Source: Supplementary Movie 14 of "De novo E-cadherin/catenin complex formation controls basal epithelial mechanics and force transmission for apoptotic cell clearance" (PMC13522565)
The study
The authors image living zebrafish embryos at blastula to gastrula stages to ask what E-cadherin does when cells of the outer surface epithelium meet apoptotic cells. Besides apoptotic cells, they use synthetic targets: lipid aggregates containing phosphatidylserine, transplanted into the embryo at about 4 hpf.

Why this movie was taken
To follow E-cadherin in epithelial cells near synthetic targets, which carry no E-cadherin themselves. Cyan is most likely E-cadherin-YFP tagged at its endogenous locus; red is most likely Texas Red-labelled lipid aggregates (colours inferred). No knockdown or drug is mentioned for this movie. Two planes of one field are stacked: top labelled 'Epithelium', bottom labelled 'Interior'. The last frame's clock reads 26.28 min; the first shows no clock. The white scale bars have no stated length.

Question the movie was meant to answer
Where are the E-cadherin signal and the lipid targets in the two planes, and does either change over time?

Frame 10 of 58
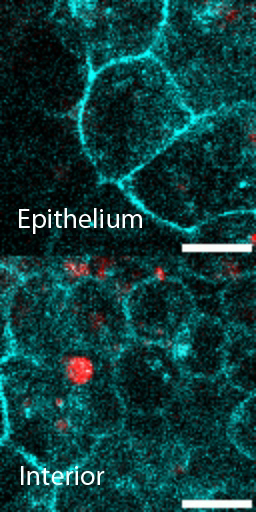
The surface epithelium of the zebrafish blastula is a single sheet of large, flat cells covering loosely packed deep cells. E-cadherin links neighbouring cells by binding E-cadherin on the cell opposite, and cytoplasmic catenins connect it to cortical actin. In earlier work, this epithelium also acts as an early phagocyte: its cells recognise phosphatidylserine exposed on dying cells and engulf them with actin-driven cups. The lipid aggregates present that "eat-me" signal but carry no E-cadherin, so any E-cadherin gathering around them would have to come from the embryo's cells, without a cadherin partner on the target.

At this point the sheet is intact where it is in focus, with E-cadherin-YFP concentrated in continuous lines along cell borders and meeting at vertices. The darker side probably reflects tissue curving out of the plane. Below, the signal is weaker and patchier around rounded outlines, probably deep cells, although the stronger borders on one side may be the lower flanks of epithelial cells.

One large, round target and several smaller ones lie in the interior plane, with few in the epithelial plane. The large target has no distinct E-cadherin rim; a few E-cadherin spots sit beside smaller ones, perhaps by chance. It lies within a faintly outlined region, but this plane cannot show whether it is already engulfed or merely lodged between cells.

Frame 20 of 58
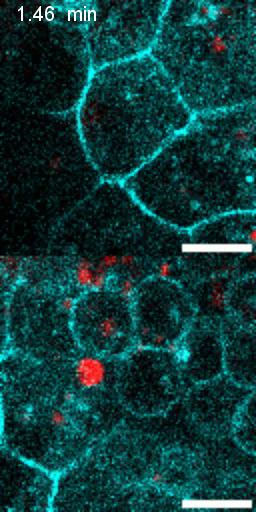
The epithelial sheet keeps its junctions in place while the cells beneath it shift. By the movie clock's 1.46 min, E-cadherin-YFP still marks the same borders and vertices, so contact with targets has not disrupted adhesion here. Below, several deep cells now show clearer E-cadherin outlines. They probably rounded or moved into the plane, because a cell-wide rise in E-cadherin this quickly is less likely.

The sharper, stronger junction and vertex to one side of the interior plane support the idea that these are epithelial flanks, reached where the embryo curves away. The large target may therefore lie within or just under an epithelial cell.

That target has moved about a third of its diameter toward the deep cells, while nearby junctions barely moved. Either cargo transport inside a cell or pushing by neighbours could do this. It stays round, about the same size and without its own E-cadherin rim; the signal along one side belongs to the adjacent deep cells' borders.

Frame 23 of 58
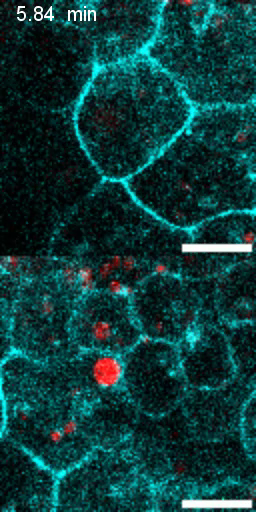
The large target keeps travelling, covering nearly two-thirds of its diameter in 4.4 min and slowing as it reaches a rounded deep cell that has barely shifted. Because the epithelial junctions also stay almost fixed, tissue drift cannot explain this. Transport within an engulfing cell or squeezing between cells still could.

If the planes are registered, the faint target haze in the central epithelial cell is out-of-focus light from this target below. That places it under or within this cell rather than the flanking one I suggested, moving inward from the cell's edge.

E-cadherin-YFP now appears as a weak crescent where the target meets the deep cell. The crescent is probably that cell's own border; it is clear only at 5.84 min and does not encircle the target, so recruitment is not shown.

Above, the central epithelial cell's borders bow outward while its junctions stay continuous, probably reflecting changed cortical tension.

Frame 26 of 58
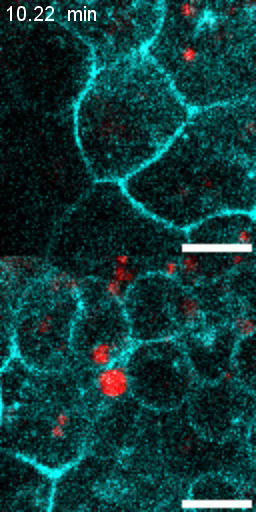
Targets beneath the epithelium are still being moved, now as separate cargoes. The large one travels almost half its diameter, mostly by 7.30 min. A smaller target within or over a deep-cell outline moves further and closes on it, mainly in the last interval. The two do not visibly fuse. The haze in the central epithelial cell shifts with the large target, supporting a position beneath or within that cell.

E-cadherin-YFP largely leaves the side of the target facing the deep cell by 7.30 min, so the crescent there was not a lasting adhesive cup. Signal instead lies along the edge facing the smaller target, and by 10.22 min it is a strong streak running from a deep-cell vertex toward the gap between them. It is probably a deep-cell contact or overlapping membranes, but E-cadherin next to the target stays above its early level throughout, so recruitment cannot be excluded.

Above, the central cell's short junction becomes roughly 40% longer without a break, mostly between 7.30 and 8.76 min. This suggests junction remodelling, although one of its vertices is poorly outlined. The bowing I noted earlier largely straightens, then partly returns, so it probably fluctuates. A small target also lies in the neighbouring cell's epithelial plane by 8.76 min, without an E-cadherin rim; its entry is not seen.

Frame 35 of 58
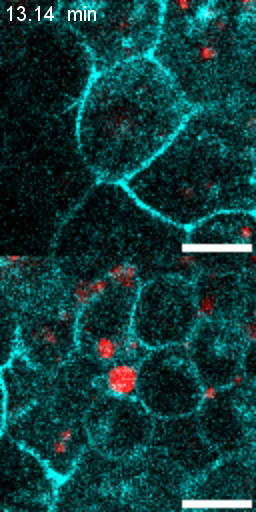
E-cadherin now gathers around the large target, which brings no cadherin partner of its own. At 10.22 min the target has no clear rim; by 11.68 min E-cadherin-YFP forms a bright crescent hugging its curved edge, strongest on the side away from the deep cell beside it, where the authors' arrowhead points. My earlier reading, that rim signal here is simply that deep cell's border, does not explain this crescent. It probably marks membrane of an engulfing cell, with E-cadherin clustered in a phagocytic cup; closely stacked membrane could also brighten it, and which cell owns it remains unresolved.

By 13.14 min the crescent has shrunk to a patch on one edge with a small loop alongside. The patch may partly be border of the neighbouring deep cell, whose outline it joins. In that last step the target moves over 40% of its diameter, while its deep-cell neighbour shifts only about half as far and in a different direction. The target is therefore not simply carried along by that cell; squeezing between cells or pulling by an engulfing cell could both do this. The two targets still do not fuse. Above, most epithelial junctions hold position, although one border and its vertex blur, probably leaving focus.

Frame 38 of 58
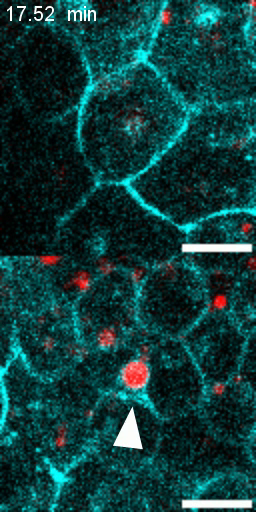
E-cadherin goes from a patch to surrounding the large target in the interior plane. E-cadherin-YFP lies mainly along one edge at 13.14 min, then caps the opposite edge with a streak and a side spur at 14.60 min. By 16.06 min it is raised on every side, though unevenly, and by 17.52 min a thin, nearly complete ring hugs the target. A brighter band lies just outside the ring, where the authors' arrowhead points. This fits an engulfing cell's cup extending around its cargo. The streak and band run into deep-cell borders, so part of the signal is probably ordinary cell contact, and a ring in one plane does not show that the cup has closed above and below.

The target moves back and forth, up to about three-quarters of its diameter per frame, as deep-cell outlines rearrange or fade, so jostling explains the sideways movement better than sustained directed transport. Meanwhile its haze in the central epithelial cell brightens at every step, which suggests the target is slowly rising toward that cell.

E-cadherin in the central cell directly above the target also increases from 14.60 min and forms a distinct patch by 17.52 min, supporting that cell as the engulfer. Its junctions remain continuous, so peripheral adhesion persists alongside target-associated E-cadherin.

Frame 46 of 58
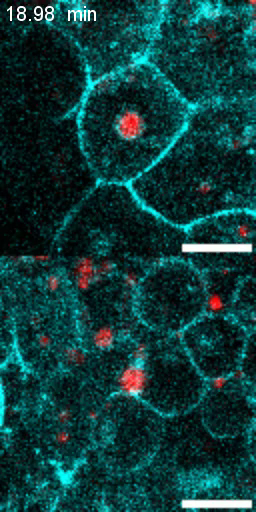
The central epithelial cell now appears to be taking up the large target inside a shell of E-cadherin. At 17.52 min its plane held only an E-cadherin-YFP patch with faint target haze. By 18.98 min the target fills that spot, bright and well inside the cell's borders, and a thin E-cadherin ring runs all the way round it. The target still looks slightly smaller here than it did below, so this plane probably cuts its upper part. This upward shift continues the gradual brightening of the haze seen before and fits the cell drawing the target into its body, with its own membrane wrapped around it. The jostling I favoured earlier no longer seems sufficient. Deep cells pushing the target into the cell's underside, or a small focal shift, could look similar; the nearly unchanged epithelial junctions argue against a large one.

Below, the target is less crisp and E-cadherin is now strongest in patches on opposite sides of it. The lower patch joins sharper deep-cell outlines, so part of the earlier band was probably their cortex. The epithelial cell's junctions stay continuous, so uptake need not cost it its neighbours. Complete enclosure in depth is still not shown.

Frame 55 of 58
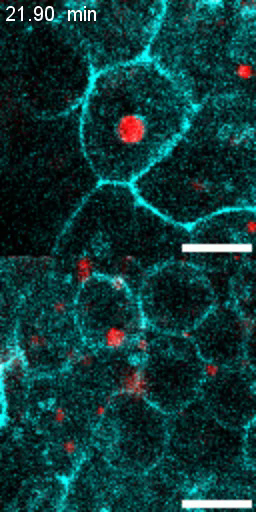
The central epithelial cell keeps drawing the large target upward while E-cadherin around it dwindles. From 18.98 to 21.90 min the target becomes larger and sharper in the epithelial plane and fades to haze in the interior plane, with little sideways movement. This steady transfer, with most junctions in place, strengthens the case for uptake over jostling or a focal shift.

The E-cadherin-YFP ring that enclosed the target in the epithelial plane at 18.98 min becomes patchy by 20.44 min, still present around roughly three-quarters of the edge, including near the authors' arrowhead. By 21.90 min one bright spot on the edge stands out, with only faint signal elsewhere. The cup may have closed, with E-cadherin dispersing or being recycled from the new phagosome. Alternatively, the rising target now presents a level with less E-cadherin, since some signal persists beside it below. Closure is not resolved.

The cell's junctions stay continuous, though one border broadens, perhaps because its membrane tilts. A smaller target also appears in a neighbouring cell's plane, without a clear rim.

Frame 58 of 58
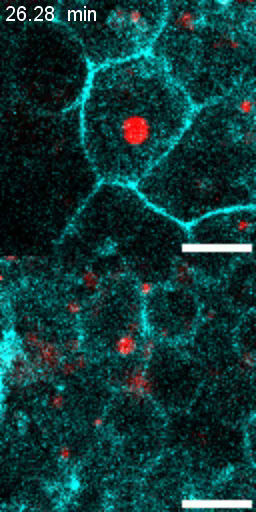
The central epithelial cell now appears to hold the large target stably, with E-cadherin no longer concentrated around it. From 21.90 to 26.28 min the target stays bright, round and well inside the cell's borders, barely moving, so the upward transfer has largely finished. The E-cadherin-YFP spot at its edge is gone by 23.36 min; any remaining rim is very faint then and undetectable by 26.28 min, although the cell's junctions mostly remain bright. This loss around the target while junctions persist fits E-cadherin leaving a completed phagosome, making its recruitment transient. No membrane marker shows closure, however, and the interior plane cannot rule out a rim lower down: target haze persists there while the deep-cell outlines fade, probably as those cells move out of focus.

One border that had broadened is sharp again by 23.36 min, while the adjoining one becomes diffuse, so the borders probably tilt in and out of the plane rather than lose adhesion. Several small targets also appear in the neighbouring epithelial cells above, and at 24.82 min one cluster has E-cadherin gathered around it. They could be further uptake, but their entry is not seen.

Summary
The zebrafish surface epithelium stays a continuous sheet while one of its cells appears to take up a target from below. E-cadherin, which pairs between neighbours to hold the sheet together, marks the epithelial borders throughout. At the start, the large phosphatidylserine target lies in the interior plane without an E-cadherin rim. It shifts among moving deep cells beneath the central epithelial cell, probably jostled sideways, and from 5.84 min some E-cadherin lies against its edge, although deep-cell borders can explain this. By 11.68 min, E-cadherin forms a distinct crescent on the target, probably marking engulfing membrane. The signal then spreads: it is raised on every side by 16.06 min and forms a thin, nearly complete ring by 17.52 min, while the target's haze in the central cell slowly brightens.

At 18.98 min the target appears well inside the central cell's outline in the epithelial plane, enclosed by an E-cadherin ring. It sharpens there as it fades below, consistent with being drawn into the cell. The ring then breaks up: it is patchy at 20.44 min, mainly one spot at 21.90 min, very faint at 23.36 min and undetectable at 26.28 min, while the target stays in place. Complete enclosure in depth is never shown directly.

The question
The movie answers this partly. E-cadherin lies mainly at cell borders in the epithelial plane and more weakly around deep cells in the interior. The large target begins in the interior (frames 10 and 23), then moves to the epithelial plane (frame 46), where it remains, leaving only haze below (frame 58). Small targets occur in both planes. E-cadherin near the large target does change: it is absent or ambiguous early, clear at 11.68 min, patchy at 13.14 min (frame 35), a near-complete ring at 17.52 min in the interior (frame 38), a ring at 18.98 min in the epithelial plane, and not evident at 26.28 min. The location changes are clear, but two planes cannot establish which cell supplied every patch or whether the cup closed.

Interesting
First, E-cadherin gathers around a target that carries none, then fades from it over about 7 min while junctional E-cadherin persists. It may be recycled from a new phagosome. The loss in the epithelial plane is clear, but that cause is uncertain, because a rim could remain between planes. Another movie of this study shows α-catenin around an apoptotic cell in the interior and little around it later in the epithelium, so the wider adhesion complex may behave alike. Full-depth imaging with membrane and Rab5 or Rab11 markers would test it.

Second, several smaller targets in neighbouring epithelial cells' planes lack a clear E-cadherin rim, whereas one small cluster has E-cadherin around it at 24.82 min. Recruitment may therefore depend more on uptake stage than on size. Confidence is low, because resolution is limited and their entry is not seen. Transplanting size-sorted targets and following each from contact would test this.

Third, one short junction of the central cell lengthens to about 1.6 times its starting length (frames 10 to 58). Lengthening began by 8.76 min, before the target rose, so uptake probably did not initiate it; ordinary tissue remodelling may. The lengthening is fairly clear, its cause is not. Comparing junction length and myosin in cells with and without targets would help.

